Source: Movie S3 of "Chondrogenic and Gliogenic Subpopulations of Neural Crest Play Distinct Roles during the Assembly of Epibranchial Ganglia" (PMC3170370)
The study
Epibranchial ganglia (facial, glossopharyngeal, vagal) are sensory ganglia whose neurons come from ectodermal placodes. The authors use zebrafish mutants and morphants with altered neural crest to ask what its cartilage-forming and glia-forming subpopulations do in ganglion development.

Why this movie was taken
It is the mutant counterpart of a wild-type movie (Movie S2). A live, anaesthetised prdm1a(nl3) mutant embryo carries TgBAC(neuroD:EGFP)nl1; EGFP, shown in greyscale, marks developing cranial ganglia and placode-derived neuroblasts. Single panel, region around the otic vesicle; each frame is a projection of a confocal z-stack (20x dipping objective). One image every 8.4 min for about 15 h; printed clock 31.00 to 46.26 hpf (hours post-fertilization); the file appears to repeat some frames. Scale bar 50 µm. The last frame carries an asterisk and labels V (vagal ganglia) and G; the caption defines F (facial ganglion) but not G, which means glossopharyngeal elsewhere in the paper, so that label is uncertain.

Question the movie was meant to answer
How do EGFP-positive cells behave, and how do the epibranchial ganglia take shape, in this mutant over this period?

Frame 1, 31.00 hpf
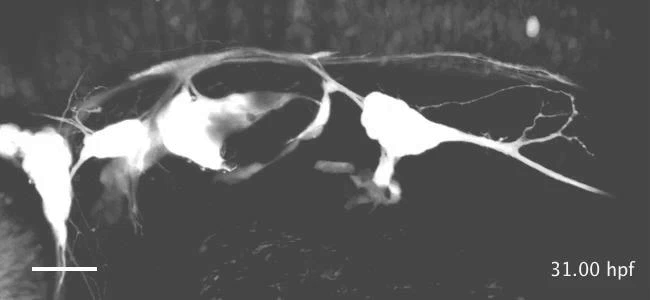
Cranial sensory ganglia form when neuroblasts leave ectodermal placodes, gather inward, and send one axon toward the hindbrain and another to the periphery. Epibranchial neuroblasts arise just dorsal to the pharyngeal arches. They normally develop beside neural crest, which supplies arch cartilage and the glia of ganglia and nerves. Prdm1a is a transcription factor needed to specify neural crest and spinal Rohon-Beard neurons (PMC8367380), so this mutant probes whether placodal neurons can still be born, move in and assemble when crest is disturbed. Only neuroD:EGFP cells are visible; crest and glia are not labelled.

At 31 hpf the earlier-forming ganglia are already large and wired. Judging by position, these are the trigeminal ganglion near the eye, the anterior lateral line/facial and statoacoustic groups in front of the ear, and the posterior lateral line ganglion behind it, with its nerve running toward the trunk. Central axons join a tract along the hindbrain, so neurogenesis and axon growth have proceeded in the mutant.

The epibranchial system looks less mature. Beneath the front of the ear an elongated oval cell is joined, through a fine process and a dim spindle-shaped cell, to the foot of a bright strand that curves down from the central root. These are probably the first glossopharyngeal neurons with a central connection; the bright strand facing the ear may instead be otic. Below the posterior lateral line ganglion lie a lone elongated cell and a dim, loose cluster with short processes, probably recent placodal neuroblasts, the cluster perhaps early vagal. Their weak EGFP fits recent reporter onset, though depth could also dim them.

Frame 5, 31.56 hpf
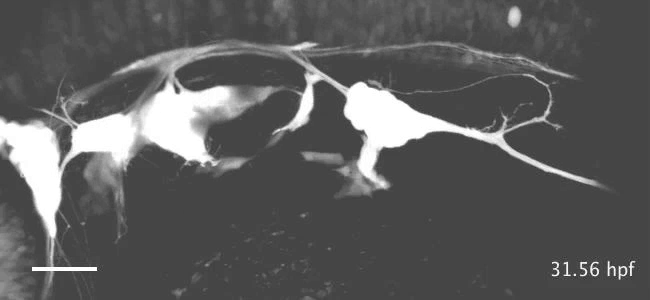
Behind the ear, the likely vagal cells rearrange over these roughly 34 minutes, with no obvious gain of new neurons. At the foot of the bright stalk below the posterior lateral line ganglion, a rounded, hooked cell flattens and stretches out until it looks continuous with the stalk. The dim cells beside it draw together into a more compact, wedge-shaped patch. This suggests that placodal neuroblasts can still change shape and gather in the mutant, although the frames do not show which way they will move. My earlier "weak EGFP" did not apply to this bright stalk and tip. The lone elongated cell remains separate and shows little net movement relative to the cluster.

Axons change faster. The looping axon's growth cone moves forward about 25 µm along the dorsal edge of the ganglion, sprouting fine protrusions, while a side branch near the loop's far end retracts. This is probably exploratory growth and pruning of a sensory arbor.

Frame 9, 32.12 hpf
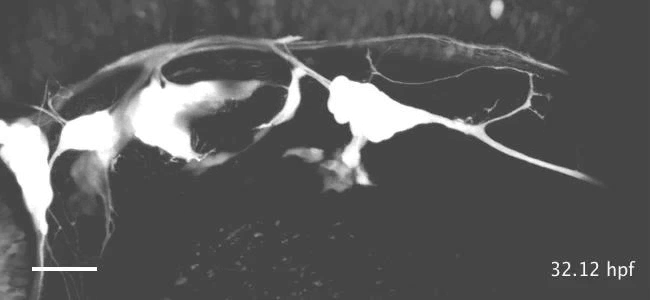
The sensory axon looping back over the posterior lateral line ganglion changes course. Its tip withdraws from the ganglion's dorsal surface, losing much of the recent advance. Within the last two imaging steps, a dorsal branch grows about 15-20 µm toward the hindbrain side, beside a fainter branch and a short remnant near the ganglion. A dim dorsal process was already visible earlier, so the axon is probably testing competing branches and withdrawing some. The twigs near the loop's base also thin out, supporting exploration and pruning. The cue is not visible.

Below the ganglion, the likely vagal cells loosen their arrangement. The bright cell at the stalk's foot separates and becomes wedge-shaped, while the stalk's end rounds up above it on a thinner neck. This corrects my earlier reading: their continuity was transient contact or overlap, not lasting incorporation. The lone cell thickens at the end facing the cluster and tapers at the other, remaining separate. These neuroblasts remain motile in shape, but the ganglion has not visibly consolidated.

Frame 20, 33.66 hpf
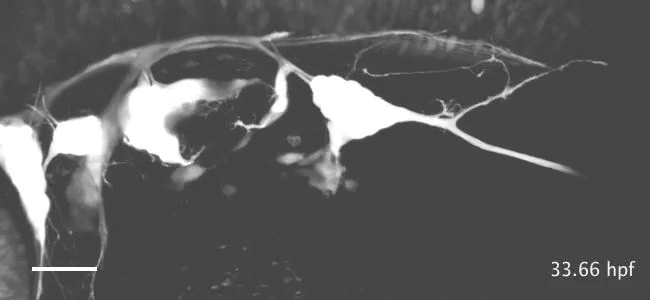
Behind the ear, bright neurons at the foot of the posterior lateral line ganglion draw up against it, while the dim, likely vagal cells stay ventral. Over about 90 minutes the thick stalk shortens into a short taper merging with the ganglion, probably by cell bodies moving dorsally, though saturated EGFP hides where they end. The lone elongated cell sends a process to the cluster, so it is no longer isolated, and its body then shortens. The wedge-shaped cell rounds up and dims at the ventral edge. A faint cell gradually appears below the ear from about 32.4 hpf, and a second faint round cell appears above the formerly lone one near 33.5 hpf, perhaps neuroblasts turning on neuroD:EGFP. The oval, probably glossopharyngeal neuron begins a faint ventral process by about 33.2 hpf.

The sensory arbor redirects its growth. A side branch from the loop's bend extends tailward roughly 50 µm, fastest early, while the returning axon thins and loses its forked tip. The fainter dorsal process remains and lengthens, so it now looks like a separate neurite, not a competing branch as I suggested. The ear-facing strand develops a brighter, forked tip, consistent with a searching peripheral axon.

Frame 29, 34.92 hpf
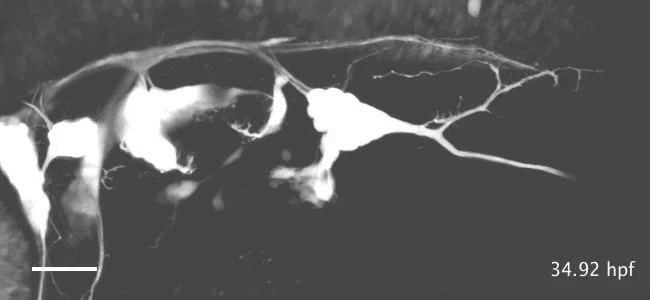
The likely vagal group is organising into a more distinct ganglion, with a bright column linking it to the posterior lateral line ganglion. Its ventral tip brightens sharply between about 33.8 and 34.4 hpf, while the column lengthens and a notch separates it from the larger ganglion's edge. Bright neurons may be sliding ventrally, and rising EGFP may add to the signal. This corrects my last note: the dorsal withdrawal was temporary and did not show lasting incorporation. The formerly lone cell now stretches along its connection to the cluster.

Below the ear, the oval neuron's ventral process lengthens to roughly 35 µm by 34.4 hpf before slowing. Its fine dorsal link, through the spindle-shaped cell to the foot of the ear-facing strand, was there from the start. The neuron is therefore adding a peripheral axon to an existing central connection, so the mutant can still build a bipolar epibranchial neuron; glossopharyngeal identity is inferred from position.

The returning sensory axon withdraws about 25 µm, while the tailward axon sprouts hooked side branches near its tip.

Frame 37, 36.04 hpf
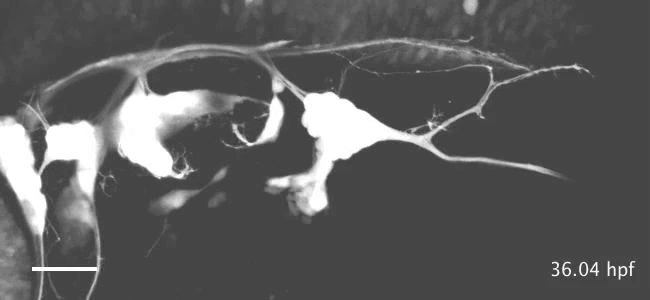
The sensory arbor shifts its growth back to the returning branch. That axon barely moves until about 35.3 hpf, then advances roughly 35 µm, most of it in the last half hour, regaining lost ground, crossing the faint dorsal neurite and angling toward the hindbrain tract. Its thinning and withdrawal were therefore temporary, not elimination. Meanwhile the tailward branch loses its hooked twigs and stops gaining ground, as expected if growth cones explore and retract locally; competition between branches is only a guess.

The likely vagal ganglion keeps its column to the posterior lateral line ganglion, and the gap near the column's foot fills in. Dim cells beneath become easier to distinguish, consistent with packing and new reporter expression. The dim round cell near the formerly lone one moves about 20 µm tailward and dorsally, then is lost at the saturated edge of the larger ganglion by 35.6 hpf, so it may have joined the mass or passed behind it.

Below the ear, the spindle-shaped cell brightens and shifts ventrally, drawing closer to the oval neuron, probably as a second cell body joining a small chain. The faint cell behind them rises about 9 µm and elongates, so a newly labelled neuroblast moves dorsally in the mutant too.

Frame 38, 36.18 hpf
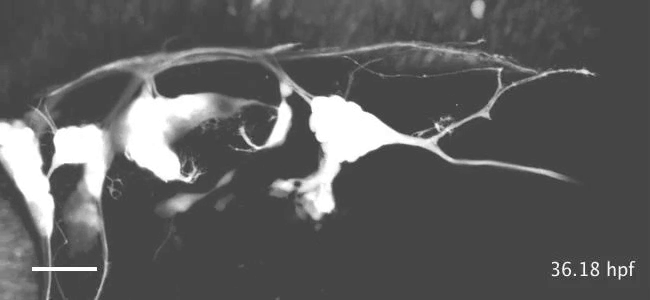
Over this single imaging step (about 8 min) the ganglia keep their arrangement. All the labelled structures shift tailward together by about 5 µm, which is movement of the embryo or stage, not cell migration.

The clearest local change is in a fine branched process beside the nerve leaving the putative anterior lateral line/facial group. Its lower twig curls until it appears to close into a small ring, while its attachment stays put. This is probably exploratory remodelling of a neurite ending, driven by rapid actin turnover, and it shows that fine dynamics are not confined to the arbor behind the ear.

The likely vagal cells stay attached by their column, but a small dark gap now separates the anterior cells from its foot, so the infilling I described is not yet stable packing. The returning sensory axon makes no clear advance after its recent spurt, and the small chain below the ear keeps its form and ventral process.

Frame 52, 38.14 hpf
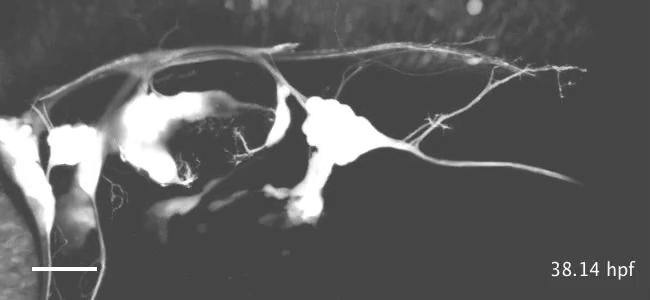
The likely vagal ganglion is now consolidating. The gap near the column's foot closes by 36.46 hpf, the column broadens and the loose ventral cells compact into a bright knob, although a narrow slit between knob and anterior cells shows again from about 37.9 hpf. Cells are probably packing together while EGFP accumulates, but saturation hides how many there are.

The cells below the ear are joining into a chain. The spindle-shaped neuron closes on the oval one until they are continuous, and by about 36.9 hpf its thin dorsal process can be traced to the foot of the ear-facing strand. This fits a glossopharyngeal central axon heading for the shared root, though overlap in depth could mimic contact. The small dim cell behind it elongates toward the anterior vagal cells and a faint bridge appears. New dim cells show below, suggesting reporter onset, and one nears the vagal knob. Loss of Prdm1a has not prevented these contacts. The oval neuron's ventral axon fades from view by about 37.6 hpf as a dim cell spreads over its base.

The returning sensory axon crosses the hindbrain-side tract by about 36.9 hpf and sends a fine tip dorsally, so the tract was not its endpoint. The tailward branch reshapes ventral twigs without net advance. Beside the tract, a diffuse patch resolves into a compact bright cell body by about 37.7 hpf, probably a neuron raising reporter expression.

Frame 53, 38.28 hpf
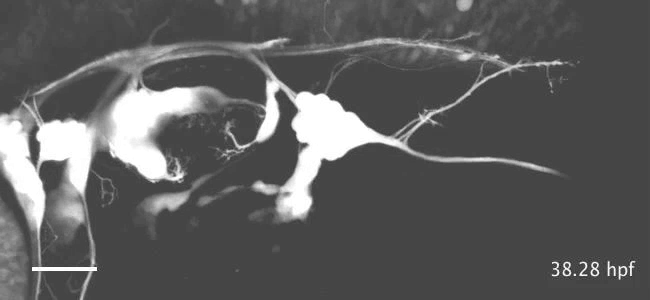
The small dim neuron below the ear strengthens its link to the anterior vagal cells in this single imaging step. It lengthens toward them by several micrometres, so the stretch bridged only by a hair-thin process roughly halves. Its one swelling becomes two along its length, as if cytoplasm, or perhaps the cell body, is moving into that process. This may be a neuroblast beginning to join the vagal group, but it could be only transient stretching.

Above it, the ear-facing strand remodels the fork of its peripheral ending: the lower branch sends finer twigs forward while its base holds, a speed that fits actin-driven exploration. The spindle-shaped neuron's process runs beside that branch toward the strand's foot, favouring a parallel path over an ending on its twigs.

The vagal cells otherwise hold their arrangement, with the narrow slit still open at the column's foot. The shared headward shift of about 9 µm is embryo or stage movement.

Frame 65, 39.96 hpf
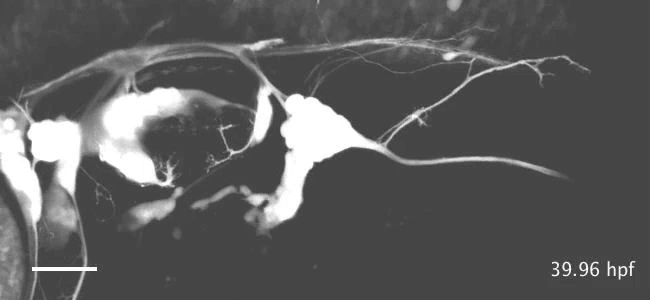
The small dim neuron below the ear only probes the vagal group before pulling back. Its bridge to the anterior cells breaks by about 38.84 hpf and the neuron shortens. It re-extends to nearly touch them by 39.96 hpf, so the strengthening link I described was transient stretching, not joining. Those anterior cells partly separate from the column, then reshape with fine protrusions and approach its foot again, consistent with changing adhesion. A dim cell beneath them brightens and is drawn into the same foot.

The probable glossopharyngeal group instead gathers in. The spindle-shaped neuron shortens to a rounded body on the oval neuron's dorsal tip by about 38.6 hpf, leaving its thin central process stretched behind.

The vagal column meanwhile becomes a thick, continuous band. The knob at its foot fades around 39.12 hpf before bright signal fills the tapered tip, perhaps neurons sliding ventrally with rising EGFP.

At the ear-facing strand, the lower ending curls, frays and then extends along the thin process, while the upper ending spreads into a T by 39.68 hpf, as if sampling targets at the ear. The tailward sensory axon resumes growth, gaining about 20 µm relative to the ganglion, mostly after 39.1 hpf.

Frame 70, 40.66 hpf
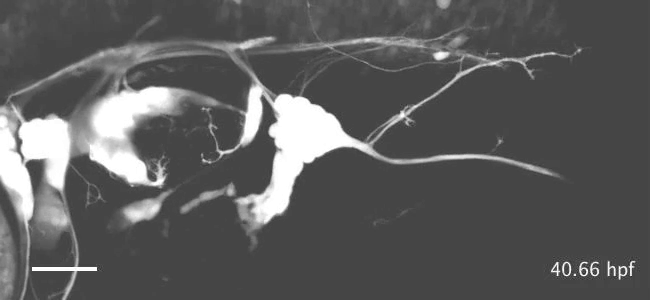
The likely vagal cells draw together again. By 40.24 hpf the slit at the column's foot closes, and most anterior cells pull in against it, forming a compact but unevenly bright foot. A faint dim body just beneath, separate at first, becomes continuous with the foot by 40.38 hpf as a ragged extension, so it is probably a newly labelled cell joining from below.

One cell goes the other way. The little rounded body at the headward end of the anterior vagal cells detaches as its neck thins between about 40.1 and 40.4 hpf, and by 40.66 hpf it is continuous with the small dim neuron below the ear, with a narrow gap behind it. Overlap in depth could mimic parts of this exchange, but it suggests loose adhesion at the vagal edge.

The two endings near the ear diverge. The upper one grows past its crossbar toward the dorsal ganglion band, mostly by 40.38 hpf, then forks as the crossbar shrinks. The lower one withdraws from the thin glossopharyngeal process and hooks dorsally, so its earlier alignment was temporary.

A fine forked twig sprouts dorsally from the posterior lateral line nerve, reaching about 10 µm. The tailward sensory axon makes no clear net gain, but its tip turns dorsally, suggesting its growth cone is steering.

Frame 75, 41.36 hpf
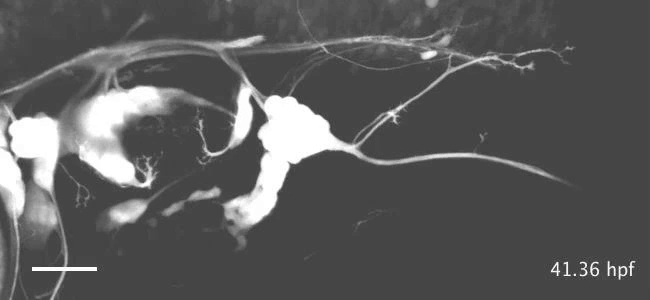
The vagal column holds together over these 42 minutes while the sensory endings around it keep remodelling. Its foot fills with stronger EGFP, and the ragged extension beneath persists as a short stub, favouring dim cells or a stable process over a brief filopodium. The bright column itself barely lengthens.

The chain below the ear still does not join it. The small dim neuron and the little rounded body become one continuous strand with three swellings by 40.80-40.94 hpf, with a hair-thin link to the vagal foot. The front two swellings then gather together while the strand narrows behind them and the gap to the foot widens. The rounded body, which came from the vagal side, is thus moving with the chain. A dim round cell beneath the oval neuron meanwhile shifts several micrometres dorsally, toward the chain's rear.

Near the ear, the upper ending loses its terminal fork and thins, while the lower one forks, curls into a ring and frays, consistent with exploration and pruning. The putative statoacoustic tuft spreads slightly instead. The lateral line nerve's twig lengthens to about 30 µm, then shortens and forks, and the tailward axon's ventral branch extends roughly 10 µm.

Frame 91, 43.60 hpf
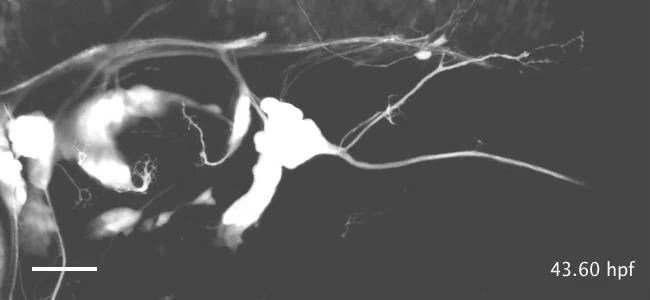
The likely vagal ganglion consolidates with little lengthening. The slit and dark gaps at its foot gradually fill, and from about 42.9 hpf the anterior cells can no longer be told apart from the column. Packing and EGFP accumulation could both contribute, and saturation hides cell borders. The dim stub beneath widens into a cap, so it is more likely cells than a process, perhaps neuroblasts recently switching on neuroD:EGFP.

The chain below the ear separates by about 41.6 hpf into a leading triangular body, which includes the former vagal-side cell, and a smaller trailing one, joined only by a thread. The dim round cell near the oval neuron, having moved dorsally, more than doubles its signal and touches the trailing one by 43.6 hpf. The chain is therefore at least three bodies and still recruits cells, yet none joins the vagal foot.

Near the ear, the lower ending loses its fork while the upper one extends roughly 10 µm dorsally and headward, leaving mainly one axon, as selective pruning would. The putative statoacoustic tuft curls into a denser basket. The tailward axon loops locally and thins its ventral twigs, then lengthens modestly.

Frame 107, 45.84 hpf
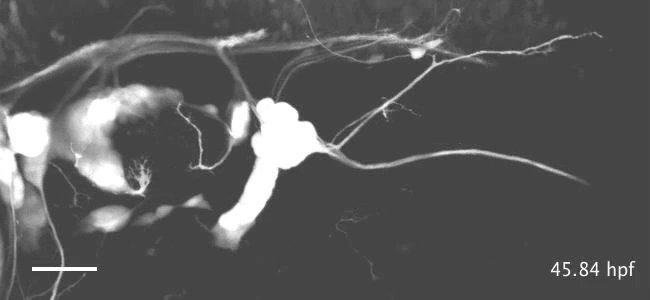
The likely vagal ganglion holds its place and length as a single column. Its outline becomes smoother and slightly narrower, consistent with compaction, and its dim cap persists without extending. Fine neurites curving from the attached ganglion toward the hindbrain tract become clearer, probably as central connections gain axons or EGFP.

The chain below the ear tightens. Its trailing cell stretches forward from about 45.14 hpf and meets the triangular one again by 45.84 hpf, while the dimmest cell blends with its rear. The triangular cell's tailward tip reaches to within about 5 µm of the vagal column, and a fine process from the vagal foot curves toward the chain, but no lasting bridge forms.

Neurite endings change most. The putative statoacoustic basket opens into a dense upright brush, and the ring on the fine branched process beside the anterior lateral line/facial nerve unfolds into a fork. The tailward axon advances roughly 20 µm, mostly by 44.3 hpf, then loses side twigs, consistent with stabilising one main shaft. Behind the vagal column, an isolated ending of unknown origin withdraws one short ventral branch after about 44 hpf and grows another, visible by about 44.7 hpf and nearly 50 µm long by 45.84 hpf, perhaps innervating skin.

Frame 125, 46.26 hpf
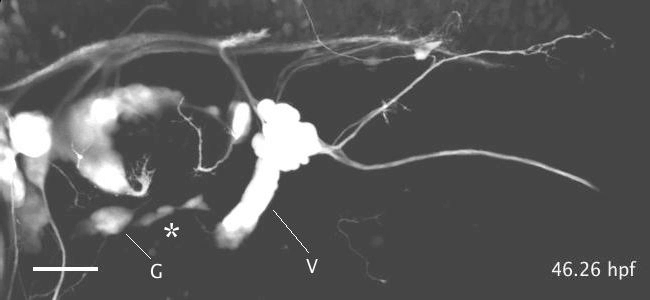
The epibranchial ganglia end the movie essentially unchanged over these last 25 minutes. The vagal cells remain one column with a dim cap, and the small neurons below the ear stay joined as a chain without reaching it. The triangular cell's tip pulls back a few micrometres from the vagal column, and the fine process from the vagal foot still points toward the chain without contacting it.

Zebrafish eventually form one large and three small vagal ganglia (PMC3866233), but the wild-type counterpart movie shows that at this age the normal vagal mass is also undivided and attached to the posterior lateral line ganglion. What differs there is its form: it is roughly twice the projected area and broad, with fingers of cells reaching under the ear. The narrow column here may therefore reflect fewer or misdirected neuroblasts; disturbed crest is the likely but unseen cause.

The authors' V supports my vagal reading. Their G marks the oval neuron below the ear, which fits the glossopharyngeal identity inferred from its position. The asterisk marks the chain, but its meaning is not given.

Axons stay active: the tailward axon gains about 10 µm and bends ventrally, and the isolated ending behind the vagal column turns its ventral tip tailward.

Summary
Placodal neuroblasts switch on neuroD:EGFP, gather beneath earlier-formed sensory ganglia and extend axons. At 31 hpf the putative lateral line and statoacoustic ganglia were already wired, while the presumptive vagal cells were a short stalk with a loose, dim cluster. The stalk shortened by 33.66 hpf, then re-extended by 34.92 hpf. From there until about 42 hpf the group became a thick column, lengthening from roughly 40 to 65 µm by cell movement, new reporter expression or both. Gaps at its foot opened and closed repeatedly, suggesting changing contacts, until the anterior cells merged with it around 42.9 hpf. It then compacted with little change in length.

Below the ear, an oval neuron (the authors' G), already linked toward the central root at 31 hpf, grew a ventral process to about 35 µm by 34.4 hpf, and a spindle-shaped neuron moved along the link to join it by about 38.6 hpf. Newly labelled cells behind it rose dorsally, stretched, touched and separated, ending as a chain still short of the vagal foot. Sensory endings kept growing and retracting throughout, on a timescale of minutes.

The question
Partly answered. In this mutant, EGFP-positive cells appear, change shape, move, contact neighbours, extend processes and aggregate, so these steps do not need Prdm1a or fully normal crest. The vagal cells form one narrow column attached to the posterior lateral line ganglion (34.92, 38.14, 41.36 and 46.26 hpf). In the wild-type counterpart, the vagal mass at 45.84 hpf is also attached and not yet divided, but it is broad, about twice the projected area, with fingers reaching under the ear, and it draws on a wider field of dim cells below. Narrowness and the stray chain, rather than lack of segmentation, are therefore the visible differences. The wild-type oval neuron also already had a ventral process at 31 hpf, about two hours before this embryo's became visible. The probable glossopharyngeal group stays small, with the asterisked neurons strung between G and V (41.36 and 46.26 hpf). The presumed facial group stays a dim cluster whose cells cannot be resolved. Crest is unlabelled, saturation hides cell borders, and one embryo of each genotype cannot show that crest loss caused the difference.

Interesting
The neurons between G and V repeatedly contact and release vagal cells (36–41 hpf) without joining, and one rounded body appears to leave the vagal edge for the chain at 40.1–40.7 hpf. They may lack a guiding substrate or stable adhesion; crest is already reported to be needed for cranial ganglia to condense properly (PMC3866233). The contacts are fairly clear, though depth overlap could mimic some; the cause is a guess. Mosaic single-cell labelling, and transplanting wild-type crest into mutants, would test it.

Endings near the ear reduce from two competing branches to mainly one, which reaches the dorsal ganglion band by 46.26 hpf, while the putative statoacoustic tuft alternates between basket and brush. This could be target selection around otic sensory patches. The remodelling is certain, the targets are not, and similar endings in the wild-type movie suggest it is not a mutant defect. Labelling hair cells, then ablating them or silencing the neurons, would test it.

A small bright cell body condenses beside the hindbrain tract between about 37.4 and 38.4 hpf and is angular by 46.26 hpf. Dimmer bodies appear beside the tract in the wild-type movie too, so it may be an ordinary neuron raising its reporter, though the projection leaves its depth and origin uncertain. Photoconverting candidate precursors and imaging at lower gain would trace it.

